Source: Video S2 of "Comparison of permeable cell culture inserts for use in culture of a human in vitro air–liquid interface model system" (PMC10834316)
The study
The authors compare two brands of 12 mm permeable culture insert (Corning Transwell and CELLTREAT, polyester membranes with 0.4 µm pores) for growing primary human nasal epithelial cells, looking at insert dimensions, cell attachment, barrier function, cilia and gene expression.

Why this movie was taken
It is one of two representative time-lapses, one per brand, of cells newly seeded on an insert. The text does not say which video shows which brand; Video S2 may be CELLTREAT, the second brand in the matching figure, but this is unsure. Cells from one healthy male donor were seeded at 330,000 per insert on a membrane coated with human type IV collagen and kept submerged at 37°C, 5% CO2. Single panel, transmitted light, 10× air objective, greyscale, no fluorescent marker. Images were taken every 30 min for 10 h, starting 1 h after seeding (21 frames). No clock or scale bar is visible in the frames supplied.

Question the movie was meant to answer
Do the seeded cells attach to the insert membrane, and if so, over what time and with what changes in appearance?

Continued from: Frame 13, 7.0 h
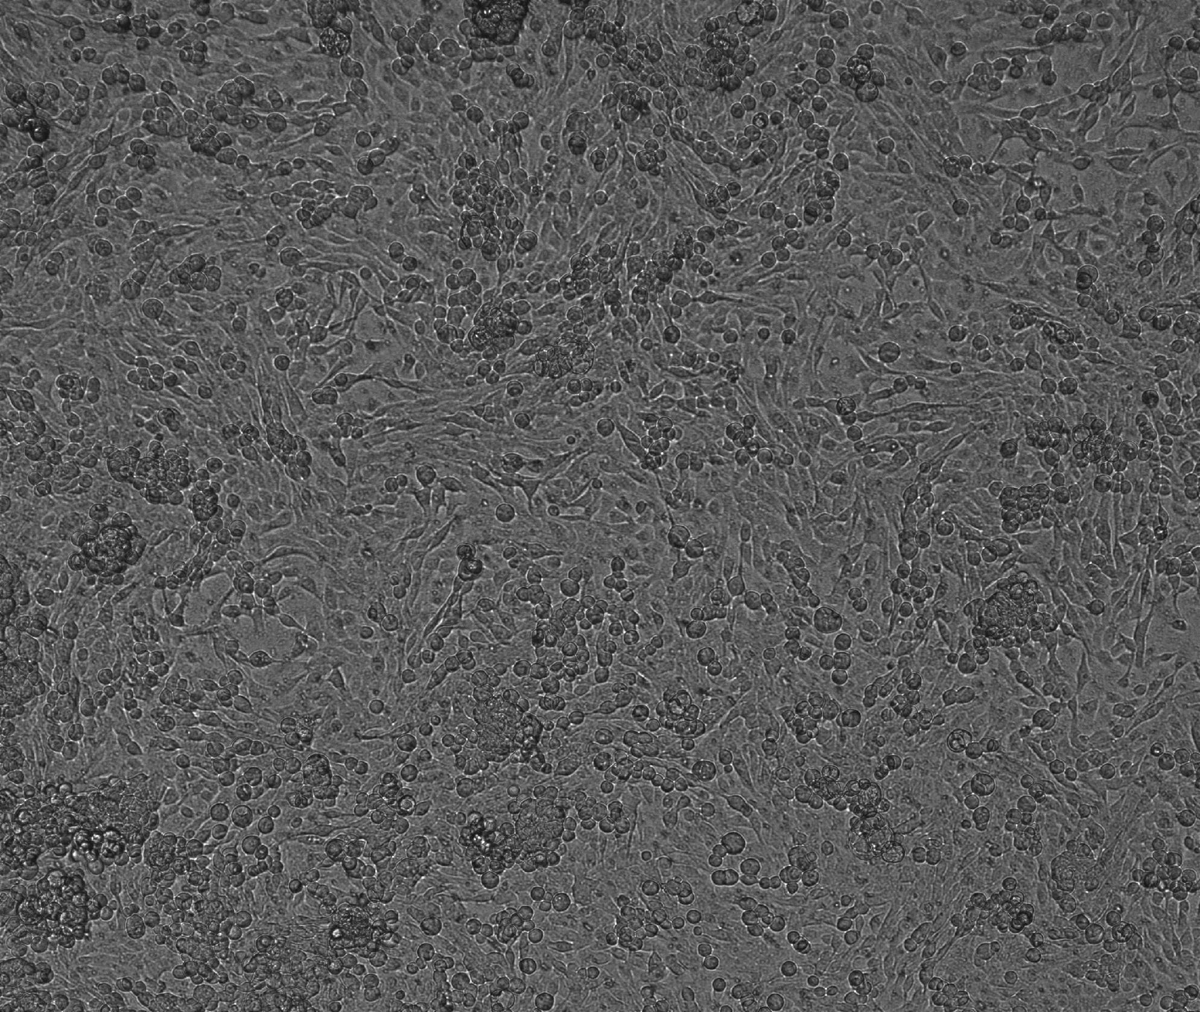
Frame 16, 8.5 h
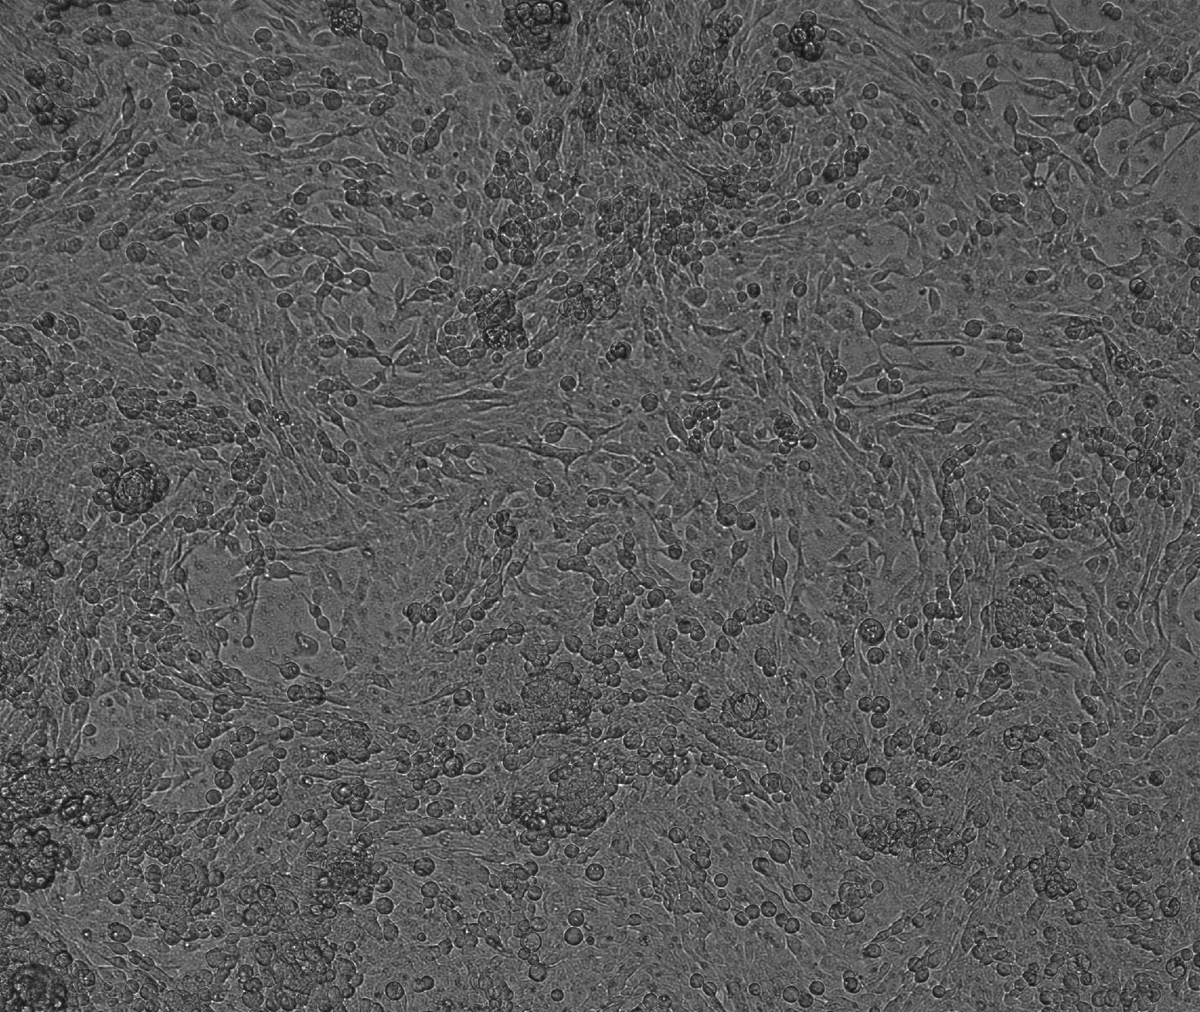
The attached cells are now pulling their layer apart faster than they can cover the membrane, as migration and contraction outpace local gap closure. The layer moves about one cell diameter per half hour toward the upper right, but the left side heads more upward and the right side more sideways, so parts of it are stretched.

In the flat patch, the bridging cells separate by 8.0 h. Some are left as a beaded chain across a much larger hole, and by 8.5 h one cell at a bridge's end has drawn in to a small sphere on a tether. This probably means its adhesions gave way under tension, while the chain supports neighbour contacts strong enough to bear load. New holes open beside the dense mass, and those toward the upper right widen.

Meanwhile, cells crowd into a finely textured zone at the upper centre. Cell paths there converge, packing the region by roughly 7% in area between 8.0 and 8.5 h, so the layer is condensing there as it thins elsewhere.

The apparent loss of spread cells at 7.5 h is a focus shift, since they are visible again at 8.0 h. Many round cells remain, so attachment is still incomplete.

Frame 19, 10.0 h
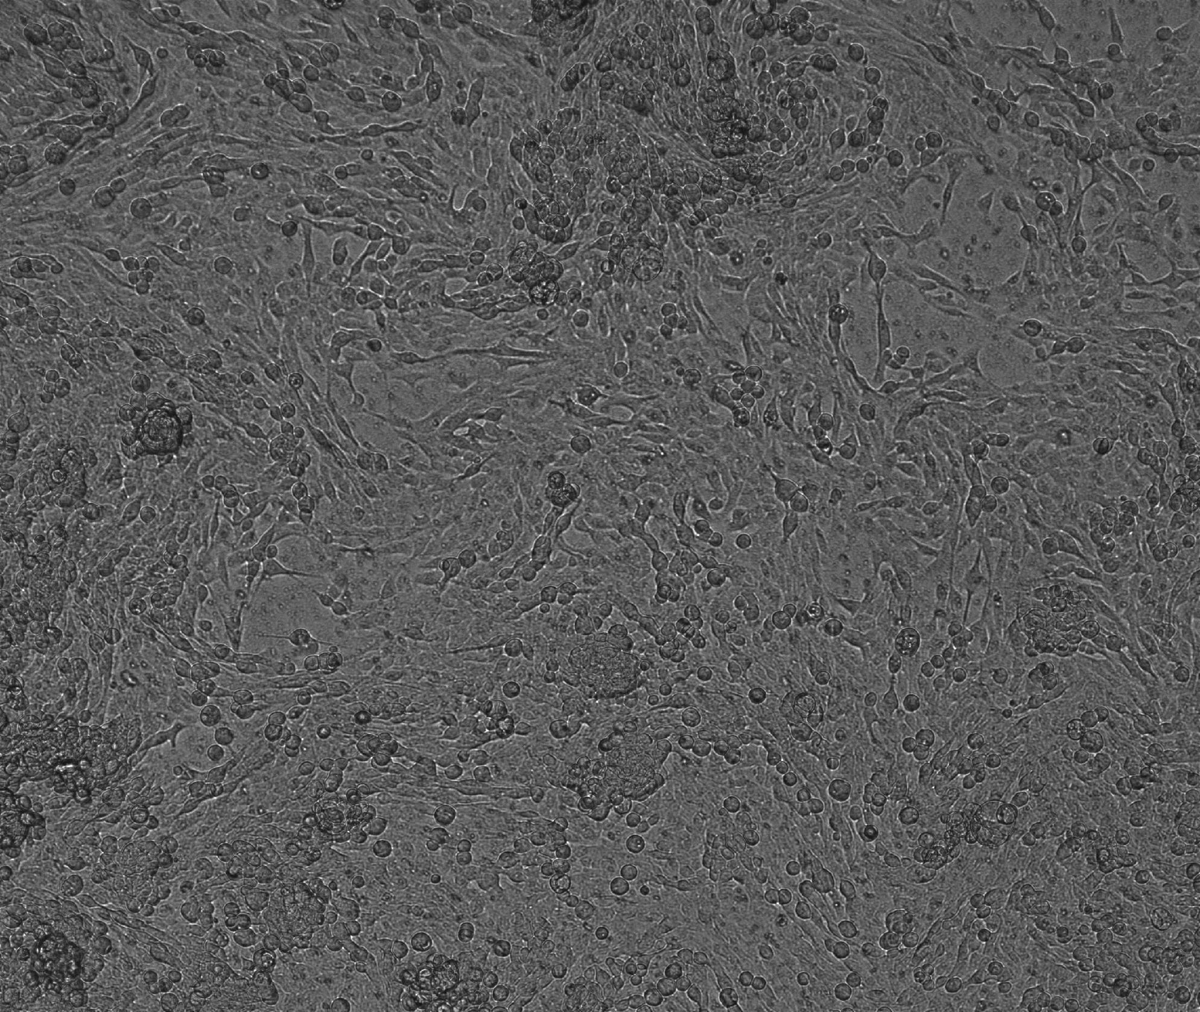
Migration continues to redistribute the attached layer, closing part of one opening while enlarging others. In the flat patch, thin cells encroach on the left side of the hole and its lower rim advances with the moving layer, but the main opening stays wide. The small sphere lies beside the tip of its former tether at 9.0 h; by 10 h a long, tapered cell spans to the lower rim, dividing the opening. That cell may be a re-extended bridge, but its identity cannot be followed through the poorly focused frame at 9.5 h. Another round cell hangs in the opening on thin processes at 10 h, suggesting weak anchorage under tension.

Toward the upper right, gaps enlarge and merge, with exposed membrane growing by more than half between 9.0 and 10 h, leaving stretched strands of cells. The finely textured zone at the upper centre becomes denser and more sharply bordered as cell paths still converge there, probably through streaming and actomyosin tension.

The sparse view at 9.5 h is a focus shift. By 10 h most cells appear attached and spread, but some round cells and compact clumps persist and the sheet remains incomplete. Barrier junctions cannot be judged here.

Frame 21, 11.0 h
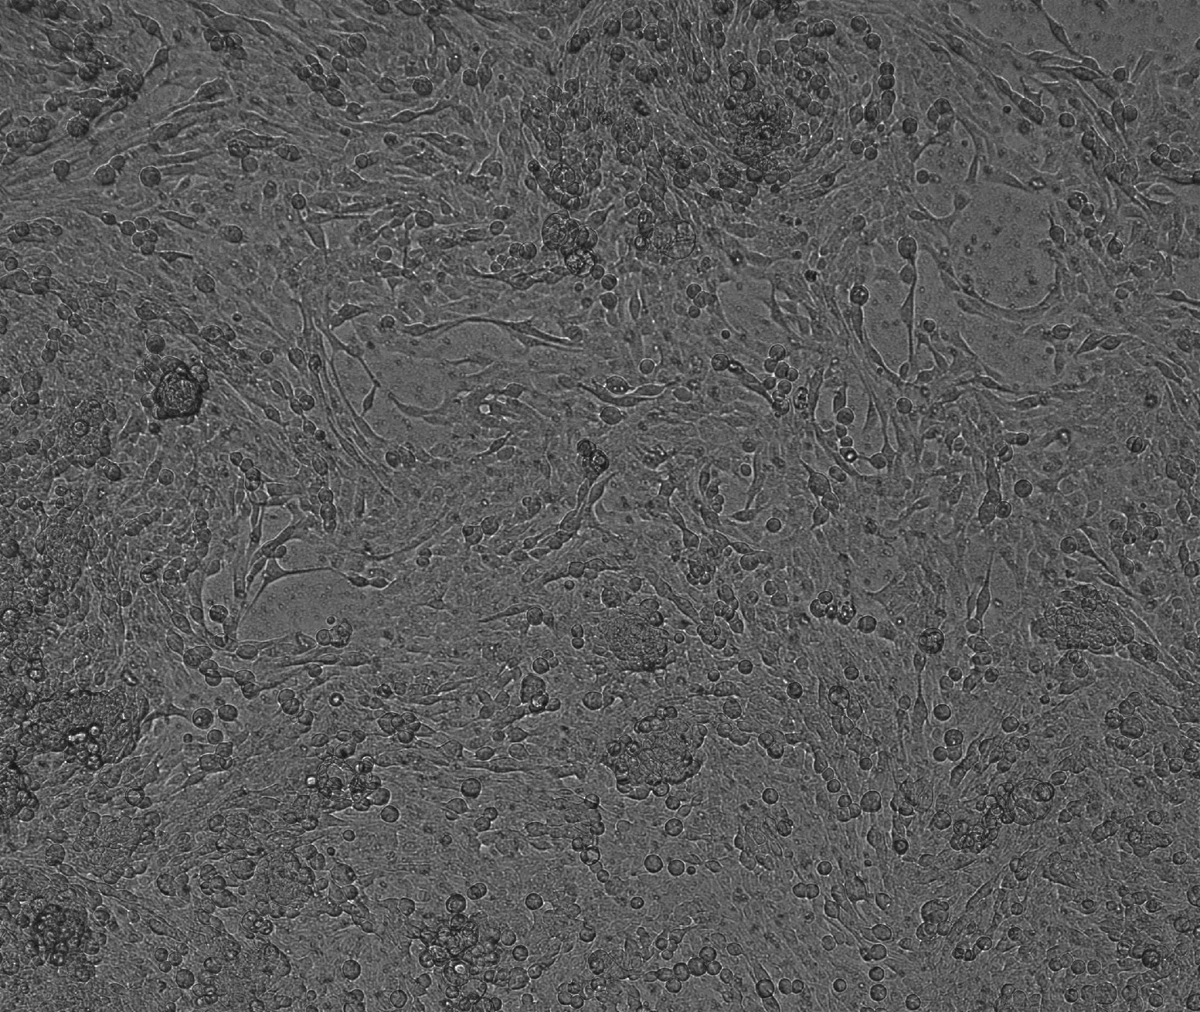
The attached layer is shifting from fresh tearing to tensioned openings held by linked cells, while small gaps close. Across the flat-patch opening, a branched cell's process reaches a pair of cells by 10.5 h, and at 11 h the join still spans the gap with a taut, concave edge. This fits actomyosin tension borne by cell–cell contacts and collagen anchors. The round cell hanging there on thin tethers has lost them by 10.5 h, and round cells now sit at the rim, so it probably retracted and joined them. The left pocket narrows while the main opening widens slightly. Beside the dense mass, thin cells largely fill a small gap.

Toward the upper right, one opening becomes rounder, lined by a curved, stretched cell, and small rounded gaps appear nearer the centre. The layer still moves nearly one cell diameter per half hour toward the upper right, now with most cells sharing that heading, so the openings are held but not settled. At the upper centre, cells curl around the clump, but convergence has stopped by 10.5 to 11 h, so further condensation is not evident.

By 11 h, most cells appear attached and spread, starting within hours, and round cells are clearly fewer than at 4 h, but some round cells and clumps remain and the sheet is incomplete.

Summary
Human nasal epithelial cells attach to collagen, probably through integrins, then use actin to spread and crawl. Pulling on collagen and on one another, they reshape the young layer. At 1 h most cells were round, but some had already flattened between the clumps. From 1.5 to 3 h, many more became angular or spindle-shaped. By 4 h several clumps of unspread cells had compacted, probably through cadherin contacts and cortical tension; from 5 h some loosened, flattened or became finely textured. Attached cells aligned into streams from 4 to 6 h, and from about 5 h they increasingly migrated together toward the upper right, reaching about one round-cell diameter per half hour. From 6 to 8.5 h, gaps widened in the flat patch and toward the upper right, bridged by stretched cells, as expected of a layer under tension. By 10 h the flat-patch hole was subdivided but still wide, the upper-right gaps had merged, and cells had condensed at the upper centre. At 11 h, linked cells still framed open gaps, and fewer round cells and some clumps remained.

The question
Yes, the cells attach; the movie answers this clearly in quality but only partly in timing and extent. Flattened cells at 1 h show that attachment began before filming, so its onset is missed. Visibly bare membrane shrank most between 1 and 2 h, spreading is obvious by 2–3 h, and spindle-shaped streams dominate much of the layer by 6 h. At 11 h most cells appear attached and spread, yet round cells, clumps and gaps persist. Appearance thus changes from round and refracting to thin, elongated and aligned. Without washing or a viability marker, loosely resting, dead and attached round cells cannot be separated. Focus shifts at 7.5 and 9.5 h mimic cell loss. Neither barrier function nor insert brand can be judged.

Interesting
1. Spindle-shaped cells come to migrate in a shared direction over a membrane that does not move. The drift is certain, its cause unknown. Video S1, the other insert, shows a similar heading and speed, and in both the thickest cell piles lie on the side cells move away from, so a density gradient may steer them; a shared external bias, such as membrane tilt or medium flow, is an alternative. Elsewhere, differentiated airway cells can elongate and move in packs without mesenchymal markers (PMC7542457), but stromal contamination is also possible. Rotate the insert, vary the seeding gradient, and stain for p63, keratin 5, E-cadherin and vimentin.

2. The layer opens holes after spreading (6–11 h), while cells converge at the upper centre until about 10 h. Contractility may exceed collagen anchorage, a dewetting-like process, or uneven migration may stretch the layer. Holes are certain, the cause is open; uneven coating is another alternative. Test with low-dose blebbistatin, traction measurements and varied collagen density.

3. Several clumps become low and finely textured (5–11 h), suggesting that aggregates can feed cells into the layer. I am moderately sure; tighter packing or focus could contribute. Track sparsely labelled cells with a viability dye in confocal stacks, and compare single-cell with clumped seeding.

